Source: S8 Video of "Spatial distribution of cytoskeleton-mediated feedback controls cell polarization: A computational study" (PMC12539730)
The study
The authors use reaction-diffusion models, together with imaging of Dictyostelium and neutrophil-like cells, to ask how feedback between the cytoskeleton and the Ras/PIP2 signalling network affects cell polarity. One component they model is PIP5K, the kinase that makes PI(4,5)P2.

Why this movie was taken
It is part of the experimental basis for how PIP5K is treated in the model. Living Dictyostelium cells express PIP5K fused to KikGR, a protein that fluoresces green until 405 nm light irreversibly converts it to red. A laser illuminates a chosen region, marked by a yellow box when conversion takes place, so that the PIP5K there at that moment is labelled red. Left panel: green channel (488 nm), unconverted KikGR-PIP5K. Right panel: red channel (561 nm), converted KikGR-PIP5K, same field. Laser-scanning confocal microscopy; scale bar 5 µm. The frame interval is not stated; the matching figure refers to its 2 and 4 min panels for photoconversion.

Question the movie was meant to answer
After local photoconversion, where are the red and green PIP5K signals found, and how do they change over time?

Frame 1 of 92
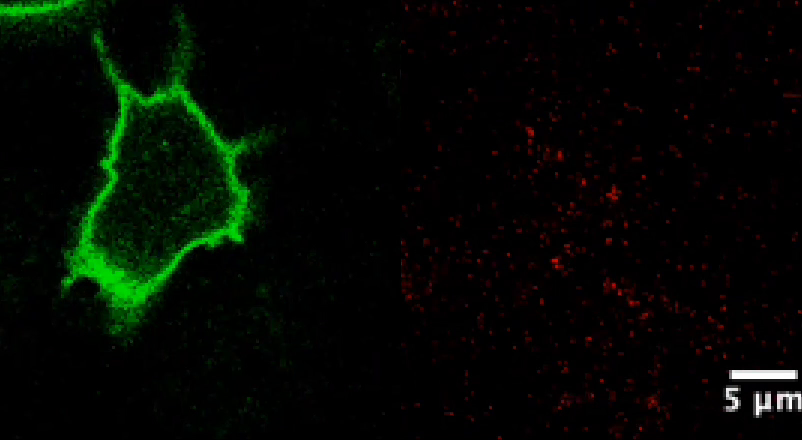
This Dictyostelium cell holds most of its PIP5K at the plasma membrane, where the kinase phosphorylates PI4P to make PI(4,5)P2. In other work on these cells, PI(4,5)P2 is high on resting and rear membrane and falls where Ras activates and protrusions form, so where PIP5K sits, and how fast it moves, bears on how the cell keeps a front and a back. A steady outline cannot reveal that movement: molecules could stay put, diffuse along the membrane, or detach and rebind through the cytosol. Converting KikGR in one region marks the PIP5K present there, so its later spread can separate these possibilities.

The cell is now in its pre-conversion state. Unconverted PIP5K traces a continuous rim and extends into thin projections, probably filopodia or retraction fibres, while the cytoplasm is only faintly labelled, so the soluble pool appears small. The kinase signal is strongest in a broad band at one end of the cell. That may be a PIP5K-rich rear, but folded or obliquely sectioned membrane would also look brighter, and one frame cannot show which way the cell is heading. The converted channel has only scattered noise and no cell outline, so there is essentially no converted PIP5K yet.

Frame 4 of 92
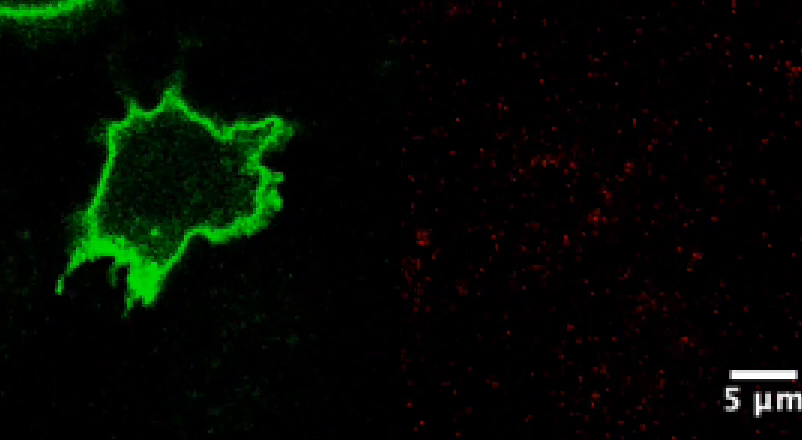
The cell is remodelling its outline before any conversion, pushing out a new front roughly opposite its PIP5K-rich end. The faint projection there thickens, and by now cytoplasm fills a blunt lobe with smaller ruffles beside it, probably driven by local actin assembly. Meanwhile, the long projections on an adjacent side fade from the optical section, by retracting or by moving out of focus.

The PIP5K-rich end stays bright but becomes notched and drawn into tapered points, as expected where membrane remains attached while the body pulls away. This strengthens the reading of that end as a rear, although it has barely advanced, so the cell is still mostly changing shape. PIP5K still lines the new lobe with no clear gap, so any front depletion is partial or not yet established; folded membrane could mask a modest loss.

The converted channel still shows only noise, so this redistribution says nothing yet about how individual kinase molecules travel.

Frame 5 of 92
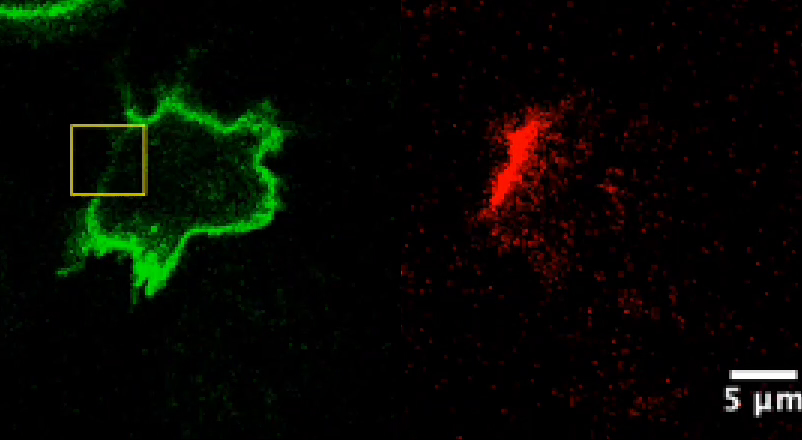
The 405 nm light has now converted the PIP5K on one flank of the cell, between the bright presumed rear and the corner that carried the long projections; the ruffling lobe lies across the cell from it. Unconverted signal on the boxed rim falls to roughly a fifth just as converted PIP5K appears as a dense strip along the same membrane, while the rest of the rim keeps its unconverted level. This matched local loss and gain means the kinase changed colour rather than leaving, and it confirms that PIP5K there was mainly membrane-bound.

Converted PIP5K reaches roughly a micrometre beyond the box at each end, probably early lateral diffusion, though stray conversion light could do the same. A converted haze appears inside the cell, strongest beside the flank and still about twice its pre-conversion level in the far half. The near part may be membrane above and below the focal plane converted by the beam; the far part is probably a small soluble pool that passed through the light.

The distant rim shows no converted outline above that haze, and unconverted PIP5K has not refilled the gap, so mixing across the whole cell membrane takes longer than this interval. The mode of travel remains open.

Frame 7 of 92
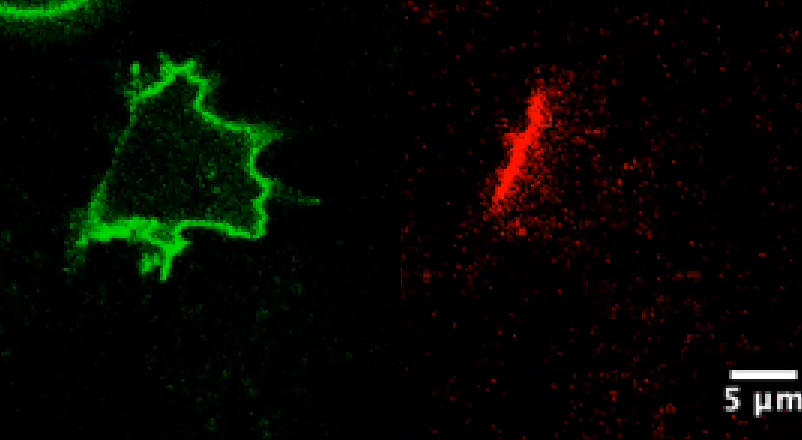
PIP5K is beginning to mix between the converted flank and neighbouring membrane, mostly by local spread. The converted strip lengthens by only about 1 µm overall, although its end shifts almost 2 µm toward a newly advancing corner, while a thin line of unconverted PIP5K returns along the flank. That line is stronger near its two ends, recovering first beside the presumed rear, and remains faint in the middle. This pattern favours lateral diffusion along the membrane. Rapid exchange through a well-mixed cytosol should refill the gap more evenly and put converted kinase on the distant rim, where no outline is yet visible; slower exchange is still possible.

The cell is also moving the membrane it is marking. It does not build on its earlier ruffling side; instead the corner next to the flank, which had carried the long projections, pushes out by about 3 µm as a new lobe and the flank pulls straight, probably through actin-driven protrusion against an anchored rear. Stretching or membrane flow could therefore account for much of the strip's shift. Unconverted PIP5K lines the new lobe, so front exclusion is not evident, and the rear remains its brightest region.

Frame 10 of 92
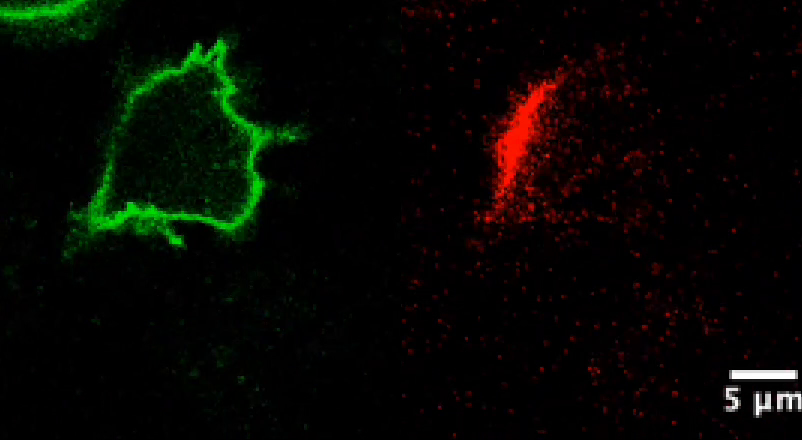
PIP5K continues to mix along the membrane, and the two pools now overlap across most of the marked flank. Unconverted kinase has rebuilt a continuous but faint rim there: it has refilled well from the rear side, yet from the middle of the flank toward the shoulder it is still only about a third of its starting level. Converted kinase remains concentrated at its original site but tapers in both directions, toward the rear corner and, as a faint tail, around the shoulder toward the tip of the new lobe. A persistent peak with graded edges fits lateral diffusion. Faint converted signal inside the cell and near the base is too weak to establish cytosolic exchange.

The flank has changed from straight to outwardly curved, so tension along it has probably eased or a broad protrusion has formed; tilted membrane may make the converted strip look wider. Meanwhile, the presumed rear loses much of its thick, folded edge and shortens its projections. Its PIP5K signal falls closer to that of the other rim, suggesting that folded membrane accounted for much of the earlier enrichment.

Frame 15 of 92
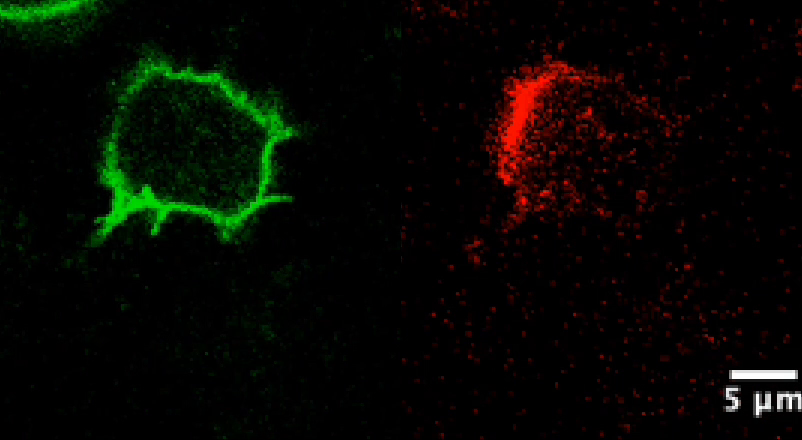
PIP5K keeps spreading along the membrane, with converted molecules now rounding the shoulder and running along the former lobe's edge as a thin, fading trail. The original flank remains the peak, and unconverted kinase there is still relatively weak, so mixing is incomplete. This continuous gradient again favours lateral diffusion. Converted signal fades more sharply toward the rear corner, but the shoulder is bulging and reshaping, so membrane flow may contribute to the asymmetry. Haze inside the cell stands above background, but could be cytosolic kinase or membrane above and below the focal plane.

The lobe did not persist as a front: its tip recedes, the adjacent concave edge fills out and the cell becomes rounder, probably as actin assembly shifts around the periphery. Meanwhile, the presumed rear corner gathers into a spiky tail and its unconverted PIP5K brightens again. That return alongside renewed folding fits packed membrane, though local recruitment is not excluded.

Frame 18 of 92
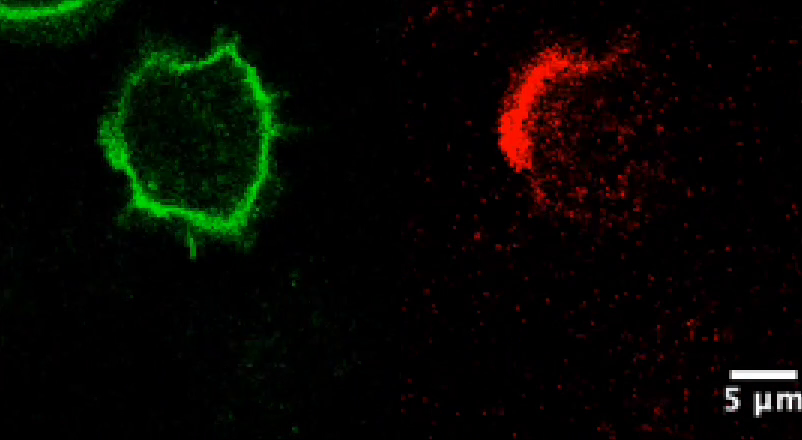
The cell lets go of its spiky tail and protrudes elsewhere. The tail withdraws by roughly 3 µm, probably through myosin-driven contraction and loss of adhesion, leaving a smoother corner. PIP5K no longer stands out there, again fitting folded membrane as the main source of the enrichment. A small PIP5K-lined body appears just inside as the tail collapses, then fades: an infolding or internalised vesicle, or membrane crossing the focal plane.

Beyond the shoulder, the cell briefly throws up a curled, cup-like ruffle that resolves into a pointed protrusion 2–3 µm beyond the former edge. PIP5K lines it without a clear gap. Converted kinase now trails along its near side toward the tip but is not evident on the far side, as expected for travel along continuous membrane.

The marked flank bulges, and its converted peak brightens near the rear-facing end. Unconverted PIP5K also thickens there, so gathered or tilted membrane is likelier than fresh recruitment. Converted signal still drops abruptly toward the former tail, so mixing remains uneven.

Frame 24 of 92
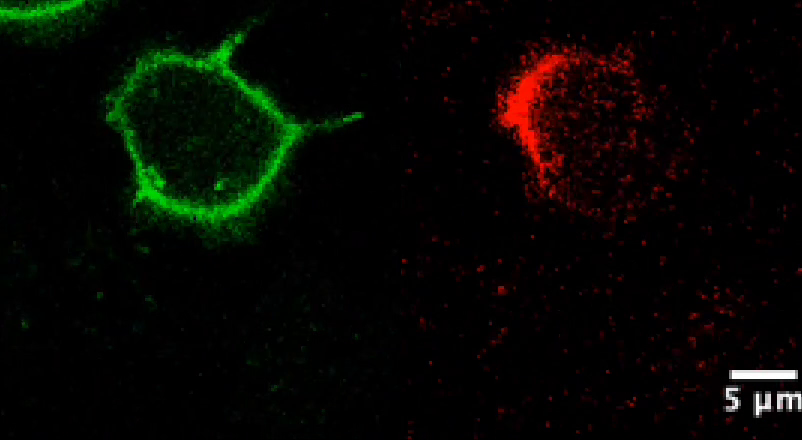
PIP5K is now spreading toward the former tail too. Where converted signal had stopped abruptly, it now tapers down the straightening flank to near that corner, which weakens the idea of a lasting barrier there. The slope on both sides of the peak supports lateral diffusion, though stretching of the flank may help. The peak remains at a small pucker that also holds unconverted PIP5K, so gathered membrane probably still exaggerates it. Far-side converted signal is no clearer than the internal haze.

The cell changes shape without committing to a front. Its pointed protrusion first curls, with converted PIP5K following its near side, then narrows to a thin process as the body rounds beneath it. The opposite flank is drawn into a corner that puts out a process about 5 µm long, either a filopodium or a retraction fibre.

PIP5K-lined structures persist inside the former tail corner, and small puncta come and go nearby. These may be infoldings or endocytic vesicles, making a purely focal-plane explanation less likely for the persistent one.

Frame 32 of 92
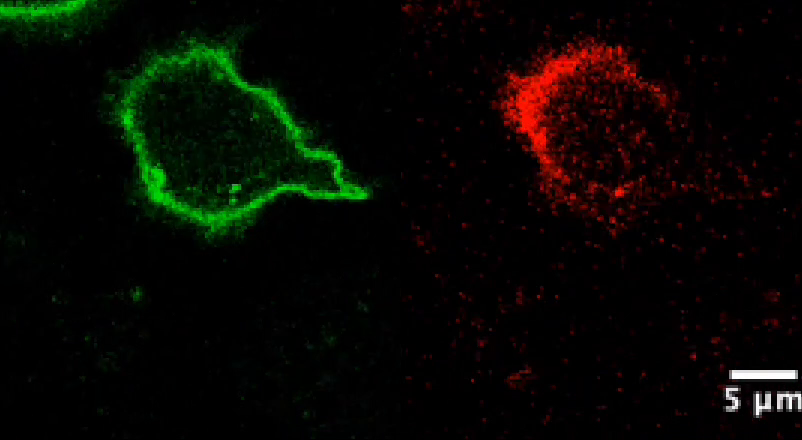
The cell now commits membrane to a larger protrusion on the side opposite the marked flank. The thin process there fades, then within about two frames the corner beneath it extends into a tapered, cytoplasm-containing protrusion roughly 5 µm long, probably by rapid actin assembly. Unconverted PIP5K lines both sides to the tip, so this young protrusion shows no clear PIP5K exclusion, although closely apposed membranes could hide a modest loss.

Converted PIP5K keeps grading outward along the membrane. It now covers the rounded shoulder, where the old thin process has been absorbed, and starts faintly down the far side. Only scattered signal, hard to tell from noise, lies near the new protrusion, as expected if kinase must travel around the perimeter. The marked flank briefly draws out a converted PIP5K-bearing spike, then its peak becomes broader and more diffuse. Spreading fits this, but tilted membrane probably contributes because the unconverted rim blurs there too.

PIP5K-positive internal structures persist near the former tail, supporting infoldings or endocytic compartments.

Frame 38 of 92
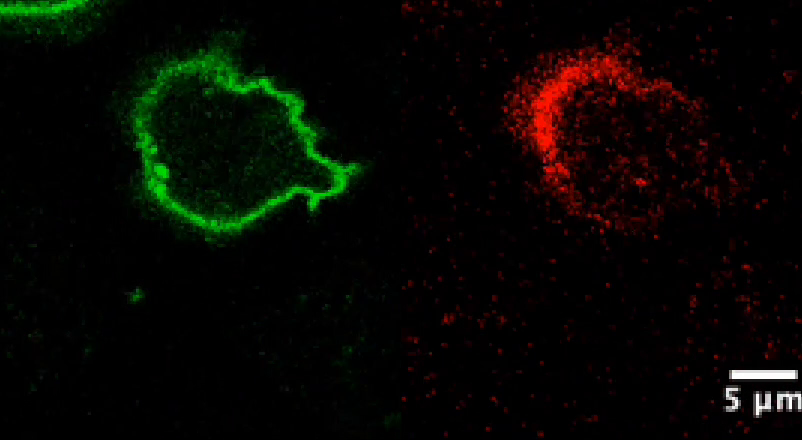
The new protrusion does not persist as the front. It first broadens from a taper to a blunt, angular tip with short side spikes, then shortens by roughly 1–2 µm while the adjoining far edge bulges within about a frame and breaks into ruffles. Actin assembly has probably shifted to that neighbouring membrane. The marked flank moves inward by about 1 µm, so the body shifts slightly away from it, probably through contraction there. Unconverted PIP5K lines the bulge without a clear gap; its local brightening probably reflects folding.

Converted PIP5K now continues down the far side as a faint, broken rim, reaching toward the protrusion's base, and also faintly outlines the base of the cell. The original flank and shoulder still dominate, so the perimeter is far from mixed. Continuous grading keeps lateral diffusion the best explanation, although a weak cytosolic contribution could now add to these distant signals.

Early in this interval, a converted spot near the base lies more than a micrometre from the nearest PIP5K-positive punctum, then coincides with one for a single frame. Endocytosed membrane could explain it, as could endosomal autofluorescence or chance overlap of moving puncta.

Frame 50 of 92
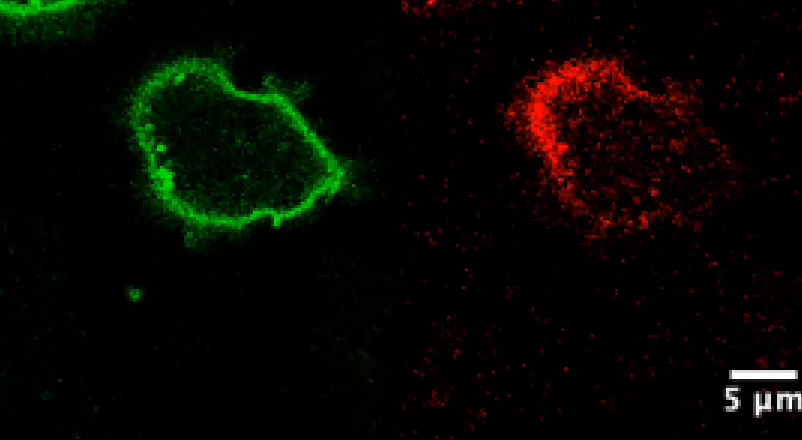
The cell keeps probing at the same corner without settling on a front. The protrusion collapses to a blunt point, re-extends by roughly 3 µm as a tapered process, then withdraws within a few frames. Local actin assembly and contraction probably alternate there. Unconverted PIP5K lines the process to its tip, so again the kinase is not clearly excluded. The neighbouring ruffles flatten into a straight edge and the membrane beside the shoulder dips inward, consistent with tension or contraction.

Converted PIP5K still mixes slowly: its peak is broader and less dominant, the shoulder is well labelled into the dip, and signal along the base is more extensive. The far corner remains faint. This gradient still favours lateral diffusion, with a minor cytosolic contribution possible.

Near the former tail, a PIP5K-positive structure briefly resolves as a ring, and structures on this inner edge of the flank carry converted PIP5K as well in some frames. That fits infoldings or vesicles formed from the marked membrane beside them, although the bright flank is very close. The converted spot near the base persists for several frames without a matching unconverted punctum, which weakens the link to PIP5K-positive endosomes and makes autofluorescence more plausible.

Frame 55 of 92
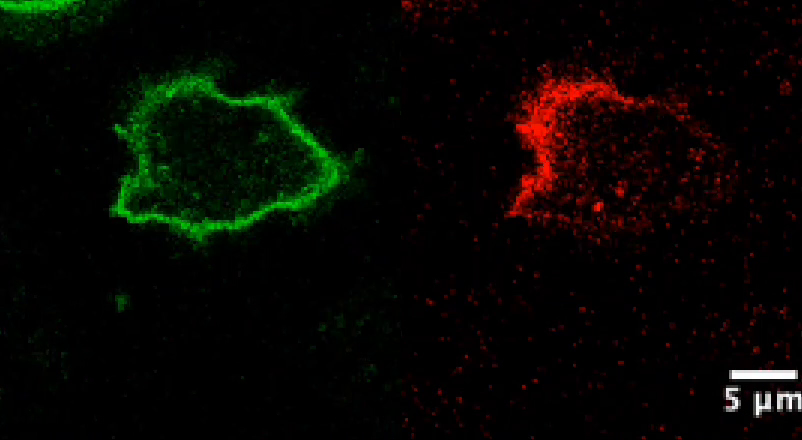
The cell turns its former tail corner into a protrusion, so that earlier rear was not a lasting pole. A small ring lined by both PIP5K pools first appears outside the corner, probably a bleb or a cup-like ruffle in cross-section. Within one more frame it becomes a tapered process reaching roughly 4 µm beyond the old edge, while the flank beside it dips inward. Unconverted PIP5K lines both sides, so again this young protrusion does not clearly exclude it.

Converted PIP5K is strong on the flank-facing side of the process but faint on the base-facing side. Membrane carrying the existing gradient was probably drawn into it, so this extension reflects shape change as well as diffusion. Converted kinase also traces the dip beyond the shoulder more continuously, but the far corner stays faint.

The PIP5K-positive structures inside the corner fade as the process forms; unfolding infoldings could supply membrane, or they may have left focus. A new unconverted punctum and the persistent converted spot do not match, so neither tracks exchange convincingly.

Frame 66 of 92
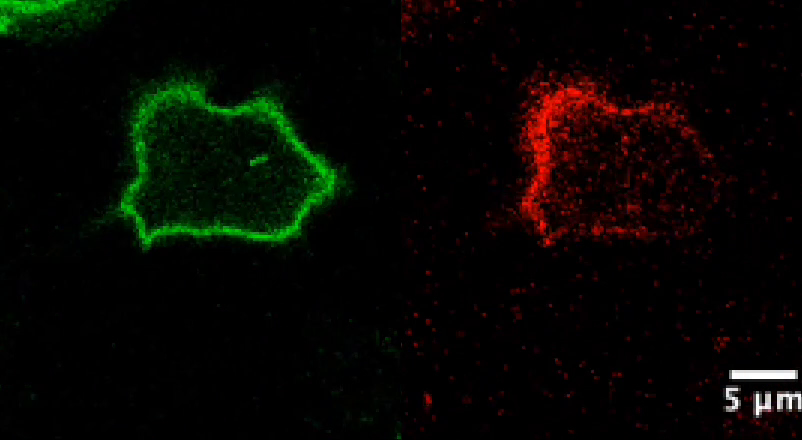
The former tail corner fails to become a lasting front. Its process extends another 3 µm or so, then withdraws within about two frames, with a small PIP5K-lined ring at its tip that is probably a curled ruffle or bleb. Short spikes and a new corner appear along the base, and that corner later flattens. The cell is probably switching among weak, competing sites of actin assembly, with PIP5K lining each one.

The marked flank pulls smooth as the process extends, and its blurred rim and local converted peak sharpen into an even band. Tilted or puckered membrane had therefore exaggerated that peak. Converted PIP5K now forms a long plateau over flank and shoulder, continues through the dip and faintly onto the far edge, and traces much of the base. The far corner remains weakest, so mixing is slow and still incomplete, as lateral diffusion predicts.

A rod-like PIP5K structure appears inside late on, without a clear converted counterpart; it may be an infolding or endocytic tubule.

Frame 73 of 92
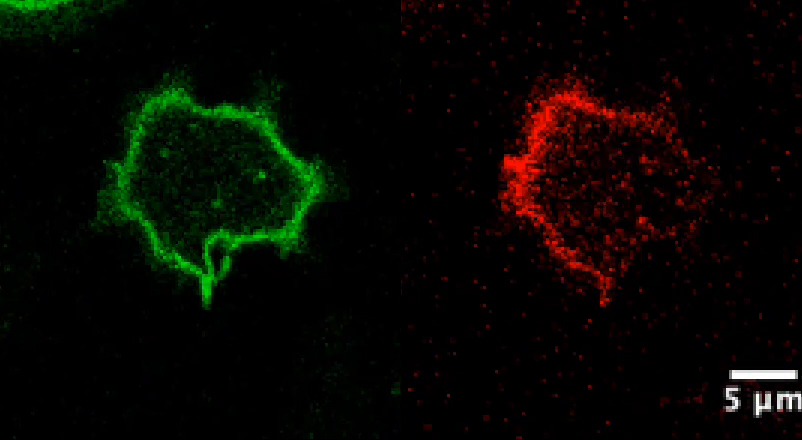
The cell folds its base into a cup-like protrusion, perhaps an attempt to engulf fluid. The former tail corner smooths as a spike forms and shrinks at the base's other end. A step then develops mid-base, and within about a frame PIP5K-lined membrane curls around a pocket of medium. By now the lobe on the flank side has advanced about 3 µm and carries a pointed tip, while the pocket narrows. Dictyostelium commonly makes macropinocytic cups through Ras-driven actin assembly, but a curled ruffle would look similar and no internalisation is visible. PIP5K lines the pocket without clear exclusion.

Converted PIP5K continues from the flank to this tip but drops sharply across the pocket, so protruding membrane probably carried the existing gradient with it. The flank's local peak returns with a blurred bulge in both pools, again suggesting tilted or gathered membrane.

The rod shrinks to a punctum and disappears, consistent with a tubule shortening, turning or leaving focus.

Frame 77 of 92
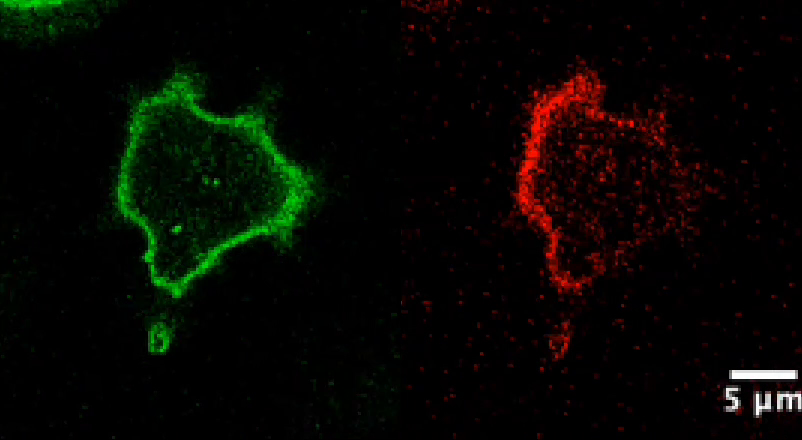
The cell turns its folded base into one broad protrusion. Within a frame the lobe widens and fills with cytoplasm while the pocket narrows to a slit, then disappears as the base edge smooths. No vesicle of matching size appears inside, so a ruffle or failed cup now seems likelier than completed macropinocytosis. The lobe then tapers, and a PIP5K-lined ring about 2 µm long appears abruptly beyond its tip, with a gap in this section. It is probably a bleb or curled ruffle joined out of focus, though a shed fragment is possible.

That ring carries both PIP5K pools, and converted kinase now rounds the lobe tip but fades along the base. This fits protruding membrane carrying the existing gradient while lateral diffusion continues.

The marked flank briefly shows a small ring, then a point, before smoothing. Its converted peak again becomes an even band, confirming that local folding exaggerated it. The far corner still has little converted PIP5K despite a thick unconverted rim.

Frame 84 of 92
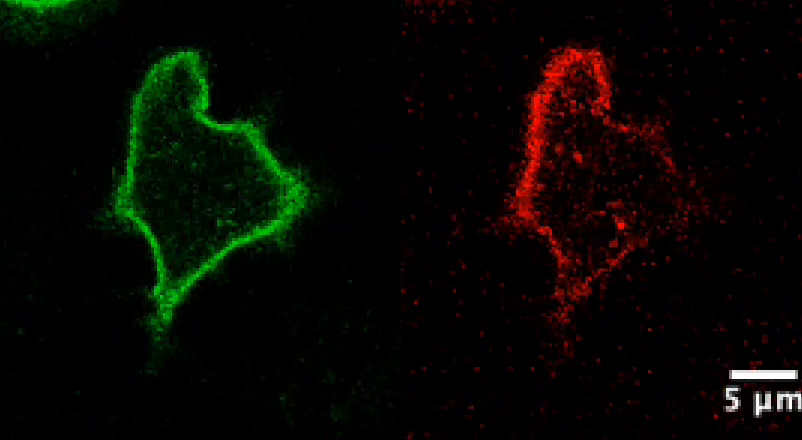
The cell abandons the protrusion at its base and starts another at the shoulder, continuing to switch between weak fronts. The ring first lengthens and joins the lobe tip within about two frames, so it was a curled extension of this cell rather than a shed fragment. The joined process uncurls into a taper with a brief side spike, then withdraws to a frayed point, probably through contraction and loss of attachment.

As it withdraws, the shoulder bulges and within about two frames becomes a blunt, cytoplasm-filled lobe, leaving a sharp notch beside it. Unconverted PIP5K lines this lobe without a clear gap. Converted PIP5K coats both its sides, then drops at the notch and fades along the far edge: new actin assembly has probably pushed out membrane already rich in converted kinase.

The base now carries a thin converted line toward the far corner, which stays faint, consistent with slow lateral diffusion. The persistent converted spot briefly coincides with a faint unconverted punctum, so an endosome regains some plausibility, although autofluorescence could appear in both channels.

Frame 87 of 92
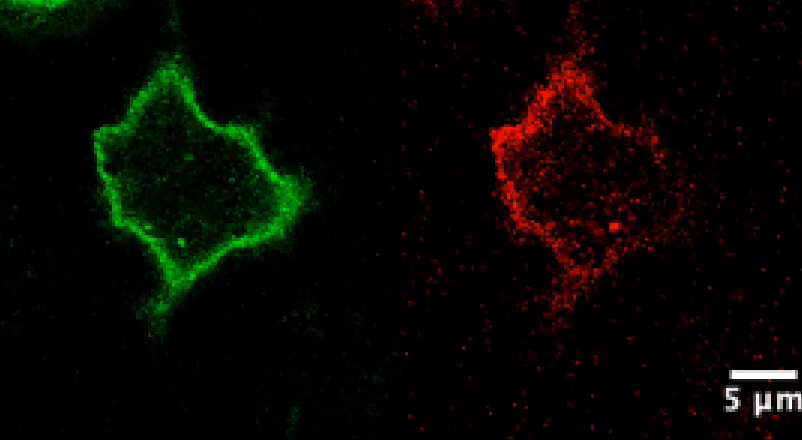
The shoulder lobe fails as a front in turn, and the cell starts a new protrusion on the marked flank. The lobe narrows from blunt to pointed and its notch opens out, while the flank bulges and then, within about a frame, juts out as an angular corner roughly 3 µm beyond its former line. Actin assembly has probably shifted there. A thin thread bearing both PIP5K pools appears at the lobe tip; because it reaches beyond the lobe's earlier limit, a filopodium seems likelier than a simple retraction fibre.

Unconverted PIP5K lines the new corner, so exclusion is again not evident. Converted kinase is brightest there, probably because the corner forms from already rich membrane and folds it. The far edge is more traceable in converted signal, but the far corner remains faint, so the gradient persists.

The converted spot and a sharper unconverted punctum now lie about 2.5 µm apart, so their earlier coincidence was weak evidence for a shared endosome.

